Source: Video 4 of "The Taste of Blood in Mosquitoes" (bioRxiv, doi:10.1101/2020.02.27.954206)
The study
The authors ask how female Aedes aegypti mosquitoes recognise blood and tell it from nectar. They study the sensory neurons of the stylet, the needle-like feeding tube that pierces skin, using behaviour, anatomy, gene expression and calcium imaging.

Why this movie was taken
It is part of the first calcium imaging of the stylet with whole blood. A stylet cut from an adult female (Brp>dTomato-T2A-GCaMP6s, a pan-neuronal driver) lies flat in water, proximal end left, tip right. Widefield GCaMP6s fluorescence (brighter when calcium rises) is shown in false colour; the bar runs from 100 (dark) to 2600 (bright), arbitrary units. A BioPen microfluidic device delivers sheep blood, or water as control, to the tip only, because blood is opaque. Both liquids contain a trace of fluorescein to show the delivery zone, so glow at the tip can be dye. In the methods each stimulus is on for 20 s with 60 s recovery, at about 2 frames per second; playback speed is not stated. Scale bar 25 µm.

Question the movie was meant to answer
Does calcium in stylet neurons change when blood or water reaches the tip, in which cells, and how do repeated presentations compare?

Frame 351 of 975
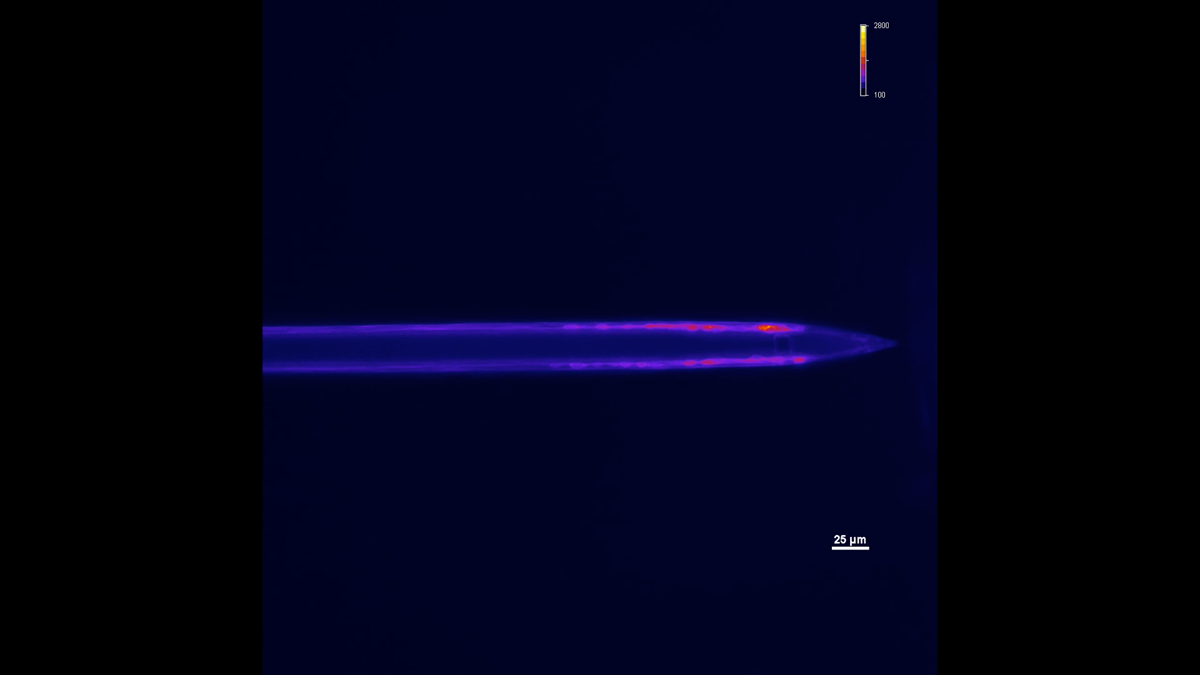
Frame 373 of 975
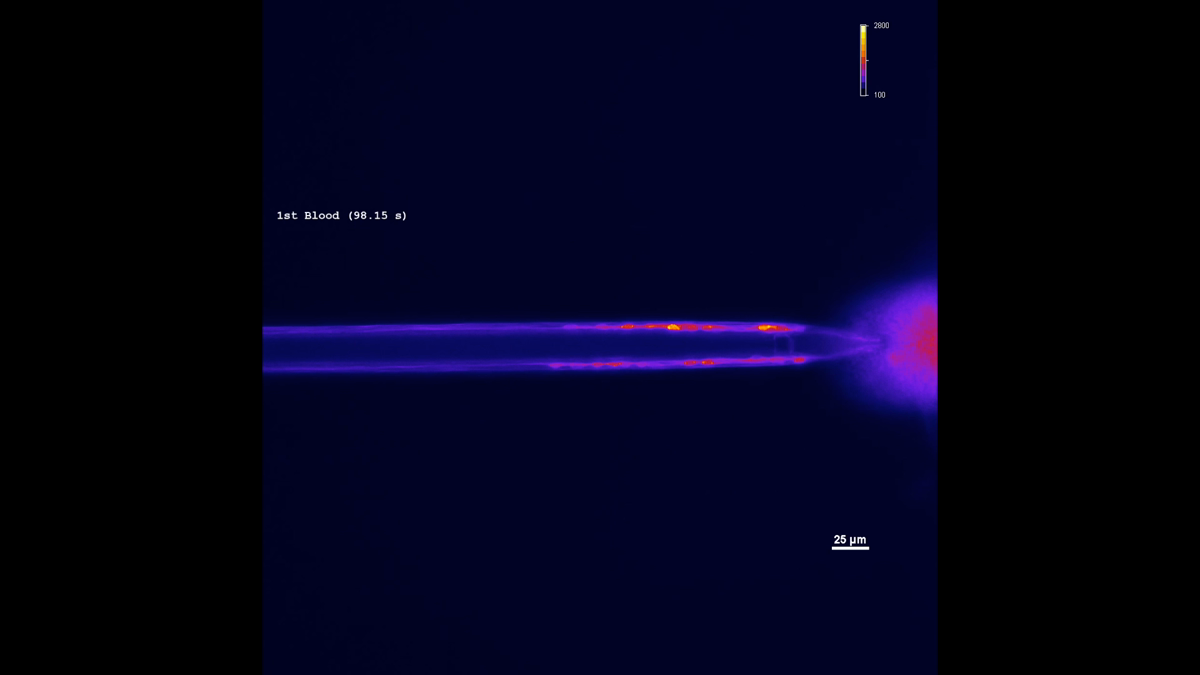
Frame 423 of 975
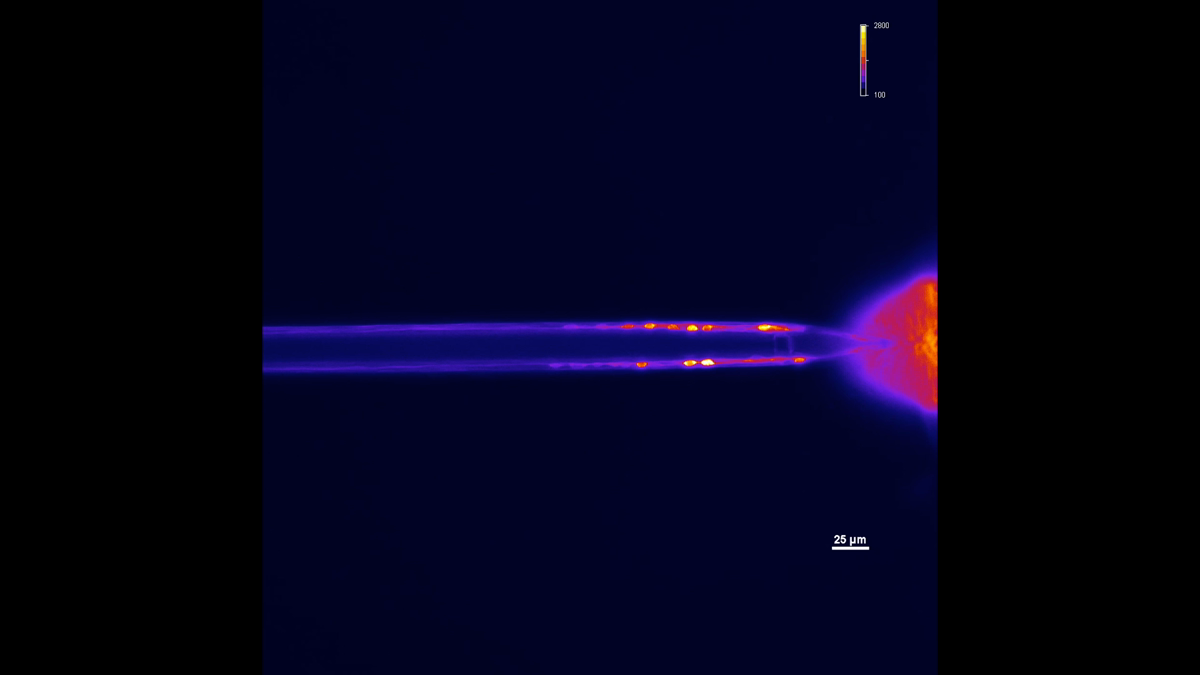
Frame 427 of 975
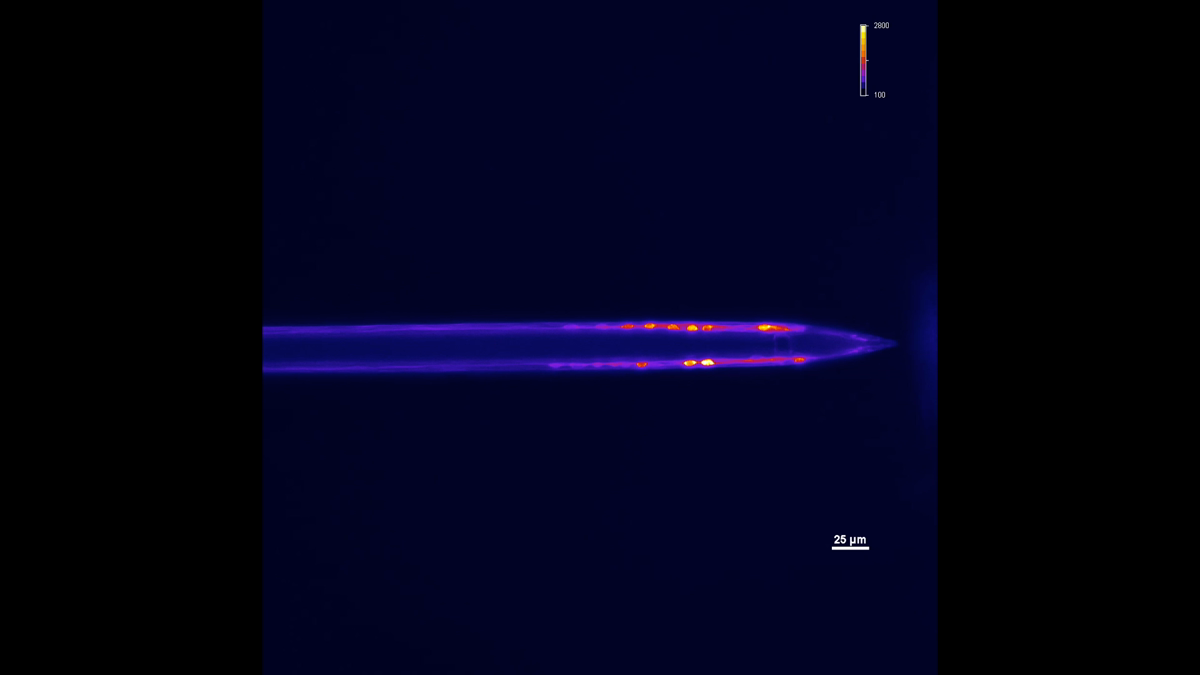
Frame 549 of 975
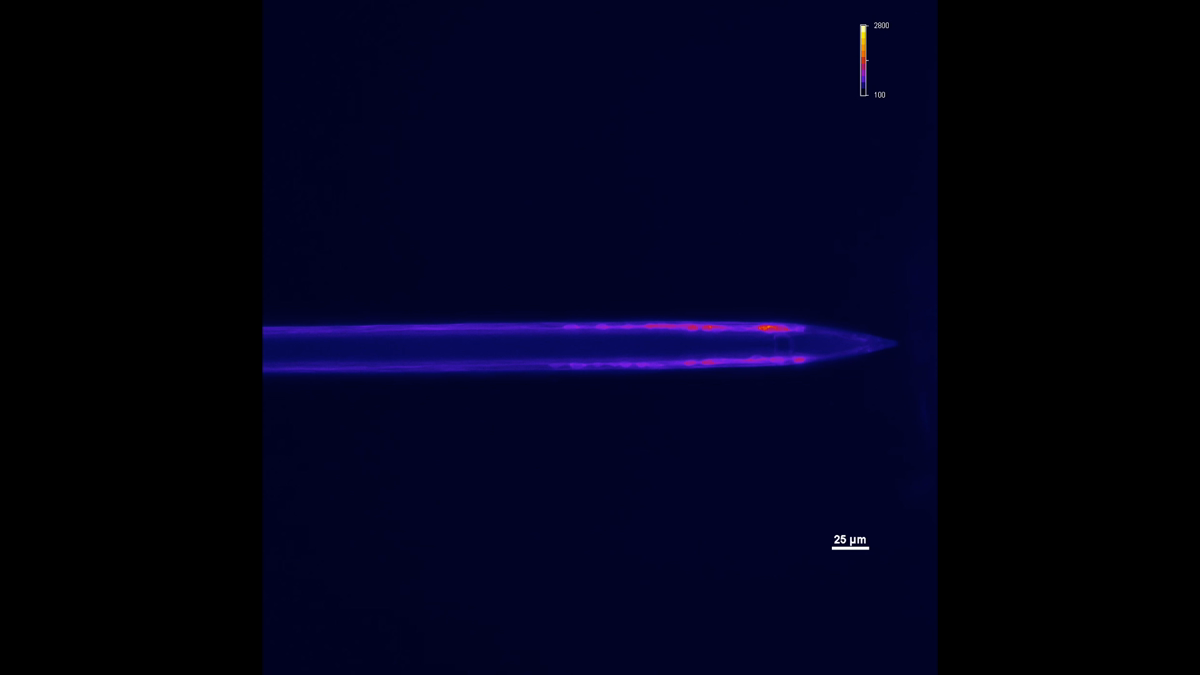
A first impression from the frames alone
Adapted neurons brighten again as blood is replaced by water. Seen: between frames 423 and 427, as the dye leaves, cells that had faded during the pulse rise (about a fifth at 205 µm, about 8% at 150 µm) while sustained neighbours dim. It recurs at 811-815 (about 15% and 7%) and only faintly at 621-625, where the plume thinned more gradually. Simultaneous rises and falls argue against a global optical change. The water pulse's end gave no shared rise, so flow stopping alone is a poor explanation. Inference: release from adaptation or inhibition, or a drop-in-osmolarity response. A cell signalling both arrival and withdrawal of blood could help the mosquito detect losing a vessel.

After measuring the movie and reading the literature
Some blood-sensing neurons flare again as blood leaves
In a mosquito's feeding needle a few neurons light up when blood arrives, fade while it stays, and briefly brighten again when two of three blood pulses are washed away; in a second needle two cells did this after blood but not after an artificial meal containing ATP.

The decisive tests (ATP alone, plasma without cells, lysed blood, isotonic bath, dTomato) are not in these movies, so the cause is untested.

The observation holds. When blood is washed off the stylet tip most neurons dim, but a few first brighten: 6 of 19 regions at the first offset, 4 of 19 at the third, none at the second. Some neighbouring regions may share one cell's light, so as few as two or three cells may be involved. The lower-row cell about 205 µm back rises 21, 2 and 14% and the upper-row cell about 155 µm back 7, -3 and 6%. Neighbours fall in the same frames, the image moves 0.02 px or less, and the end of water does nothing. The raw red channel agrees.

In Video 5, another stylet, 2 of 12 responding cells rise (20% and 11%) when blood ends and none when Mix+ATP ends. These two have the highest Mix+ATP-to-blood ratios. Off-size follows that ratio (rho 0.83; 0.70 without the two cells). The profile resembles the paper's ATP cluster, but that identity is inferred, for two cells only.

Mix+ATP is salty and also gives way to water, so falling osmolarity or stopping flow should have acted there too; the caveat is one trial, with cells still highly active. Release from adaptation or from a blood-borne brake (about 30%) remains open, but after the second pulse the cell had faded 83% and scarcely rose.

I lean, at about 40%, to a by-product of the assay. The bath is MilliQ water. Red cells mixing with it should burst and free ATP at both edges of the pulse, while intact blood holds little, as the paper notes. Timing is mixed: the off-cells are early under blood and not distinctively so under Mix+ATP in Video 5, and early at the first pulse in Video 4, but mostly not at pulses two and three; one equally early cell hardly rose at offset. Lysis was never seen. The idea that it helps detect a lost vessel is speculation.

The paper already plots the shape: the middle neuron of Figure 4I has two peaks per blood presentation, about 18-19 s apart by my reading. The text says only that waveforms differ and are stable, and its peak measure ignores offset. Off-type responses are known in fly larval taste neurons (PMC8709573). What remains is the blood-but-not-Mix+ATP contrast, on two cells. The authors' raw traces could extend that count.

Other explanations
1. Release from inhibition or block by something in blood (about 30%). For: fading under blood but not Mix+ATP; off-size tracks fading on pulses 1 and 3. Against: on pulse 2 L600 had faded by 83% and rose by only 2%; no blocker shown. Suppression by salt-responsive neighbours is less likely, since Mix+ATP contains the salts and the cells did not fade.

2. General rebound after adaptation (about 12%). Against: pulse 2, and cells such as x=636 (fades 48%) and x=620 (43%) in Video 5 with off-changes of -0.5 and 1.7 units.

3. Drop in osmolarity or salt (about 10%). Against: Mix+ATP, about 280-290 mOsm by arithmetic on its salts, also gives way to water, 0 of 12 cells rising. Caveat: the two cells were then still highly active (x=701 at 222/255, near ceiling; x=545 at 103/255, not), so a small rise could be hidden. One trial.

4. Mechanical or flow-stop (about 5%). Against: no rise after water or Mix+ATP.

5. Optical artefact, focus or motion (about 3%). Against: opposite signs in adjacent cells, shift at most 0.02 px, flat walls, red-channel check. The refuting test the reader named, dTomato, is not in the movie; the paper says traces with unstable dTomato were discarded.

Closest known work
Nearest: the source preprint itself (opened), Fig 4I, which plots the two-peak waveform. Left as new: timing tied to blood withdrawal, presence after blood but not Mix+ATP, and the higher Mix+ATP/blood ratio, the last two from 2 cells in 1 stylet.
Nearest other paper opened: PMC8709573 (passages), Drosophila larval taste organ, whole-organ GCaMP with water as solvent and wash; reports ON, late/OFF and deactivation responses and discusses ephaptic inhibition. Same: off-type calcium responses in primary taste neurons. Differs: other animal, single tastants, no blood.
PMC6597239 (passages): Aedes ppk301 neurons respond to water and salt; no blood-offset response in the passages returned.
Not opened, abstract openings only: PMC8307140 (lytic release of ATP) and PMC10938694 (Rhodnius pharyngeal taste organ). PMC7669694 was tried as a guess at the published version; not in the collection.

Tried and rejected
Motion or focus: shift at most 0.02 px. Dye halo: would fall, not rise. Saturation: rising cells are mid-range. Lookup-table error: red channel agrees. Flow stop: no rise after water or Mix+ATP. Osmotic drop: disfavoured by one Mix+ATP offset. 'More gradual thinning' at the 2nd offset: difference slight, n=3. Correlation carried only by the two off-cells: it weakens to rho 0.70 but stays. Early response of off-cells as proof of lysis: mixed, clear at Video 4 pulse 1 and in Video 5, mostly not at pulses 2-3. First Video 5 crop missed the stylet, redone.

